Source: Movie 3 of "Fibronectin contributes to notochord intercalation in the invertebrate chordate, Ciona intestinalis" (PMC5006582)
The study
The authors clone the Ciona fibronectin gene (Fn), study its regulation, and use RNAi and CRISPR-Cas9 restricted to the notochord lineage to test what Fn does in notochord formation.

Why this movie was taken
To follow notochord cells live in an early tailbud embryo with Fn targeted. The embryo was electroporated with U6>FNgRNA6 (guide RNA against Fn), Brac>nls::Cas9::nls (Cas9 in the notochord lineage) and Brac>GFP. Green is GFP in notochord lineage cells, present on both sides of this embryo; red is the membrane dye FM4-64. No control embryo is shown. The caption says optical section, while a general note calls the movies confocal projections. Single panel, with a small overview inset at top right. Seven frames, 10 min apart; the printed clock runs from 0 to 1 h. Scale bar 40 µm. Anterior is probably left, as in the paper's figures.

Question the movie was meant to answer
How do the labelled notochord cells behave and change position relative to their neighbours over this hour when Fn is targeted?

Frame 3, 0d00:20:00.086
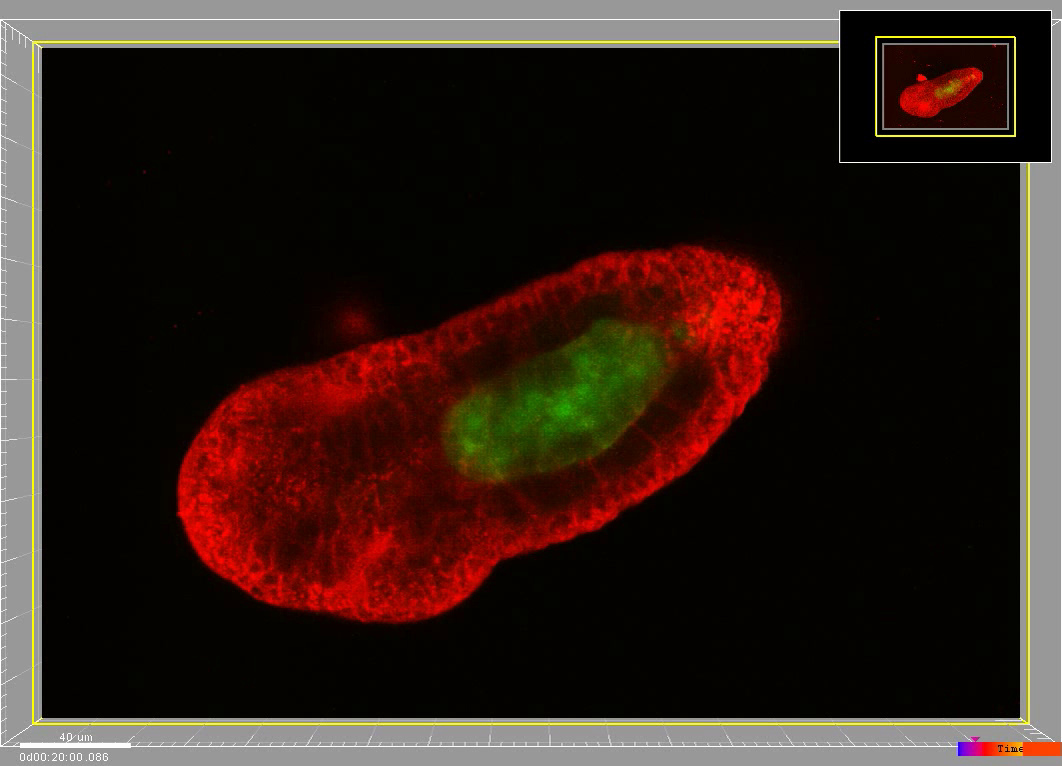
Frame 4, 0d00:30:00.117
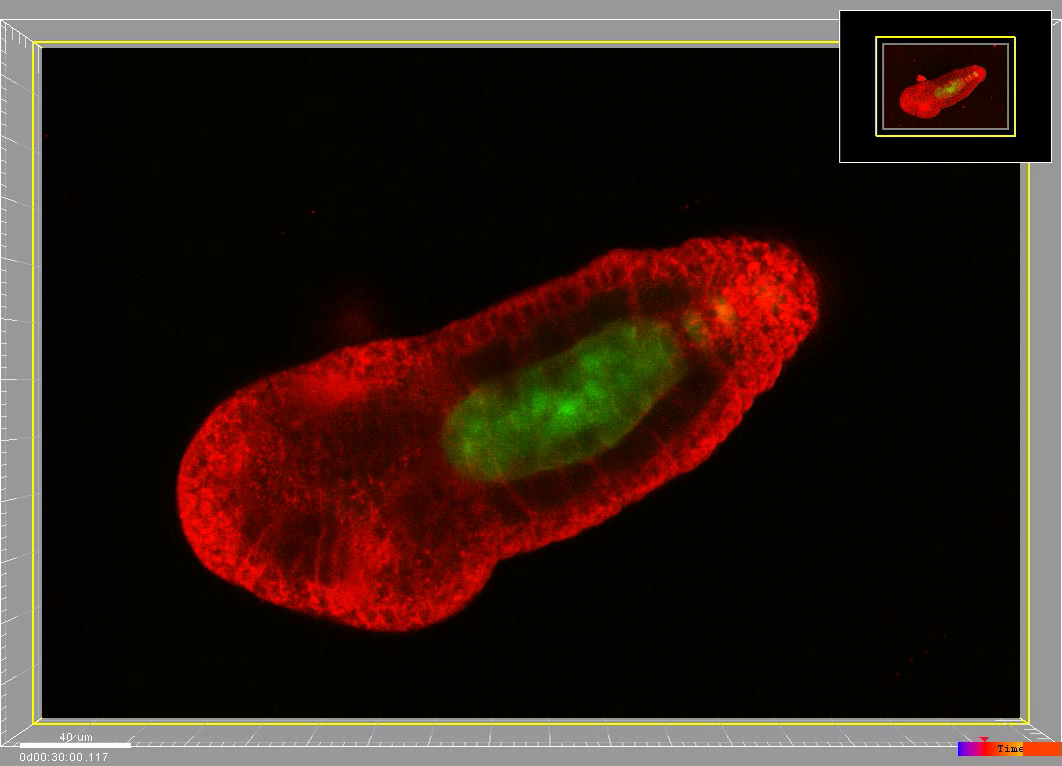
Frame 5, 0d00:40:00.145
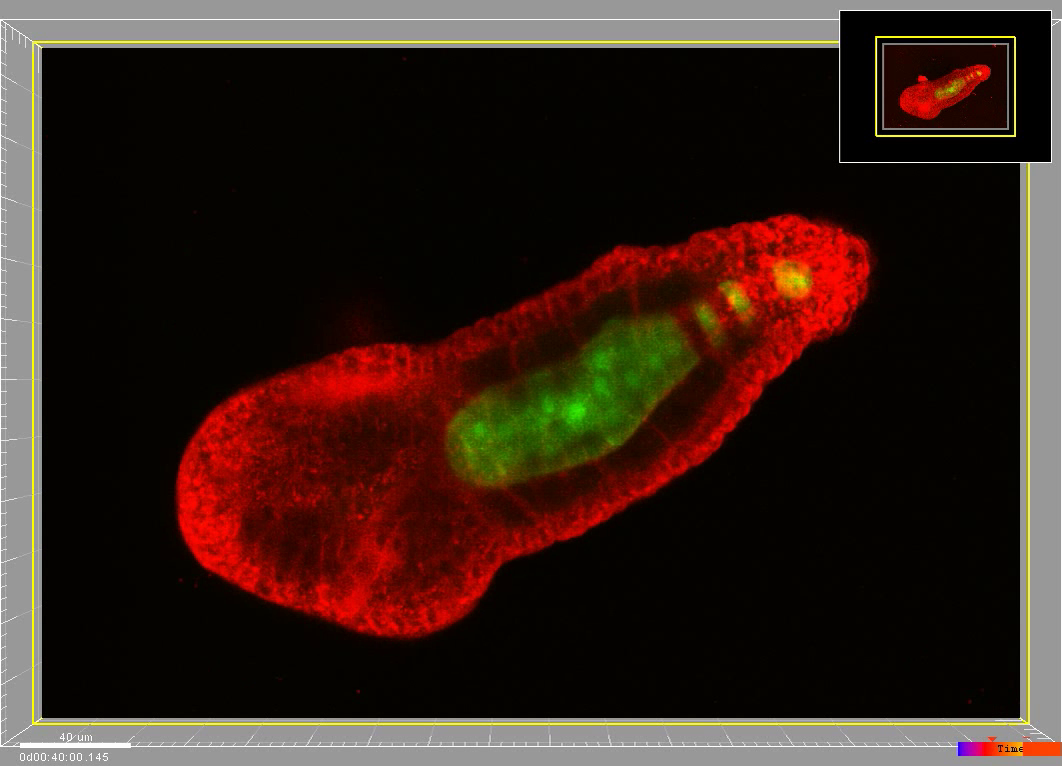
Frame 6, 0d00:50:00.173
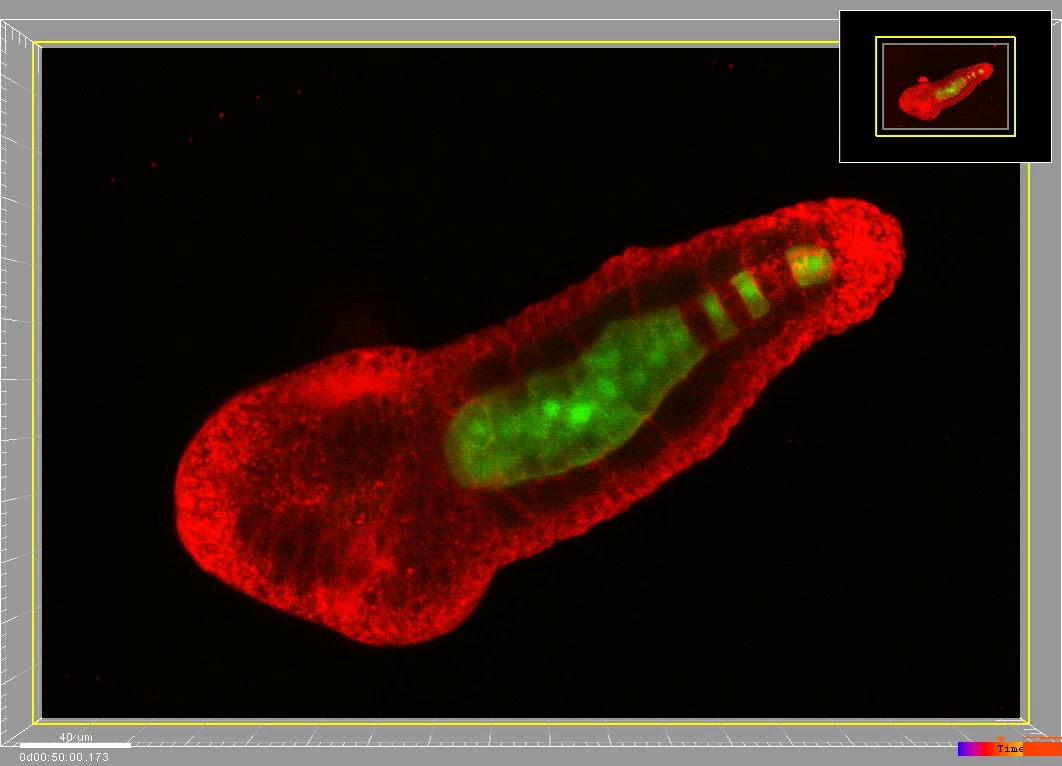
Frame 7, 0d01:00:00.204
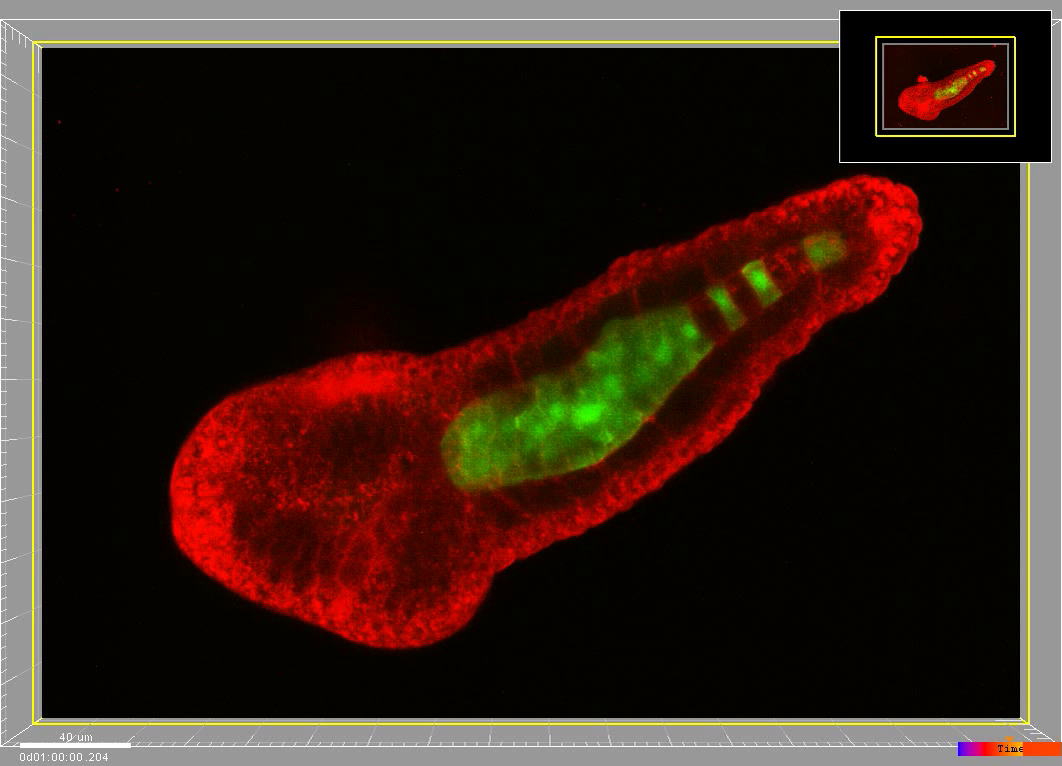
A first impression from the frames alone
Abrupt boundary between an unconverged mass and an already stacked file within one notochord. Seen: the GFP-positive mass stays several cells wide up to its blunt wedge end. Directly behind it lie flat transverse plates about one cell across, with no zone of two-wide or partly wedged cells between them in this plane. Known: Ciona has 32 primary notochord cells and 8 posterior secondary ones from a different lineage. Inference: the step may be the primary/secondary lineage border. That would mean the Fn requirement, Cas9 timing (Brac starts later in the secondary line) or normal intercalation timing differs sharply between lineages, rather than failure being graded along the axis.

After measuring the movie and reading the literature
Wide notochord mass tapers into mosaic single file
In one sea-squirt embryo with fibronectin targeted, a wide front notochord mass tapers to nearly the width of a tidy rear file, and the sharp edge between them is mainly a change in which cells carry the green label; it may be the border between two cell lineages, an idea the authors had already published.

The first reader saw a wide notochord mass meet a stacked file with no transition, and proposed the border between primary and secondary notochord lineages.

What cannot be tested comes first. There is no lineage mark, z-stack, control movie or measure of editing or Fn protein. The step also fails to repeat, in 0 of 2 informative embryos. In the second bilateral embryo the posterior labelled cells are the most disordered. In the unilateral embryo posterior cells separate sooner, without a step. The earlier embryo is too young.

In this embryo, the mass and file are real in frames 4-7. The edge is mostly not one of shape. In frame 7 the mass narrows from 42 to 25 um over about 28 um, and the next green plate is 22.5 um wide. The difference is about 3 um in frames 5-7; it is about 6 um in frame 4, when the file is partly out of plane. Width does not tell how many cells lie side by side, so a hidden two-wide zone is neither shown nor excluded.

The label does change sharply. The mass is green throughout; the first plate behind it is at background, and labelled and unlabelled plates then alternate. Unlabelled plates have membranes and nucleus-like shadows. I count 7-8 cells, or up to 10 if the long unlabelled plates are double. Eight, the size of the secondary lineage, is allowed but not shown. The file comes into the section during frames 3-5, so its formation is not seen.

I give about even odds that the label edge is the lineage border, with only one side of the secondary lineage transfected. Random mosaicism would look the same. Even if right, it would not show a lineage difference in the need for fibronectin: the unlabelled cells probably lack Cas9 as well. Tail taper, posterior-first timing and help from unlabelled neighbours remain open. Weak Brac activity in the file is unlikely, as its labelled plates are as bright as the mass; later editing is untested.

The paper already has the main idea. It reports worse anterior-medial defects and posterior cells that often intercalate fully, suggests that primary and secondary populations differ, and offers tail taper as the alternative. Fig. 4c shows the wide middle and posterior file, and Fig. 5b agrees. The other papers I opened in part show nothing closer.

What is left is the mosaic file of one embryo, seemingly undescribed. Z-stacks with lineage marks and mismatch-guide controls would decide it.

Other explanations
These are causes of the wide-front, narrow-back shape and can combine with each other and with the border reading, so they do not sum to 100%.
1. Tail taper or normal posterior-first timing (about 45%). For: smooth narrowing; mass still lengthening (major axis 127 to 145 um, frames 4-7) and slightly narrowing (minor axis 53.2 to 51.3); authors offer taper. Against: fixed late-tailbud Fig. 4c still has the pattern. No control movie to test timing.
2. Help from unlabelled neighbours (about 30%). For: alternating plates. Against: MOESM10 posterior is mixed too but disordered.
3. Lineage-specific need for Fn (about 15%). For: fixed embryos, worse anterior-medial defects. Against: MOESM10; taper and mosaicism confound.
4. Later or weaker Cas9 in the secondary line (about 10-15%). Against weak expression: labelled plates are as bright as the mass (plate bins 108 and 138 against 93-131 in frame 7). Later onset untested.
5. Section plane: partly true. The file comes into view during frames 3-5, so appearance is not formation; saturated red near the tip hides membranes in frame 5. It does not explain the shape in frames 6-7.

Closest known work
Nearest: PMC5006582 (source paper, opened): same pattern, same primary/secondary reading and the taper alternative, in fixed embryos. Left as new: only the alternating labelled and unlabelled plates behind an all-labelled mass in 1 embryo, seemingly undescribed. Others, passages opened: PMC8814421, primary and secondary (B8.6) notochord and transgene mosaicism, no Fn or intercalation test. PMC11341064, Ano10 CRISPR lowers the intercalated fraction while controls finish, no lineage step in passages read. PMC4417934, prickle mutant aimless, odd polarity of the posterior-most cell, no lineage step in passages read. PMC7661463, polarity review, nothing on this. PMC2966392, Eph and convergent extension, no passage on the secondary lineage returned. Seven searches found nothing closer.

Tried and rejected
Large step in width at the junction: rejected for frames 5-7 (about 3 um), though frame 4 gives about 6 um. Dark plates as empty gaps: rejected (membranes and nucleus-like shadows). Weak Brac reporter in the file: not supported. Exactly 8 cells: not reachable, 7-8 and at most 10. Stacked cells inside the posterior mass: lines too weak. Repeat of the step: 0 of 2.

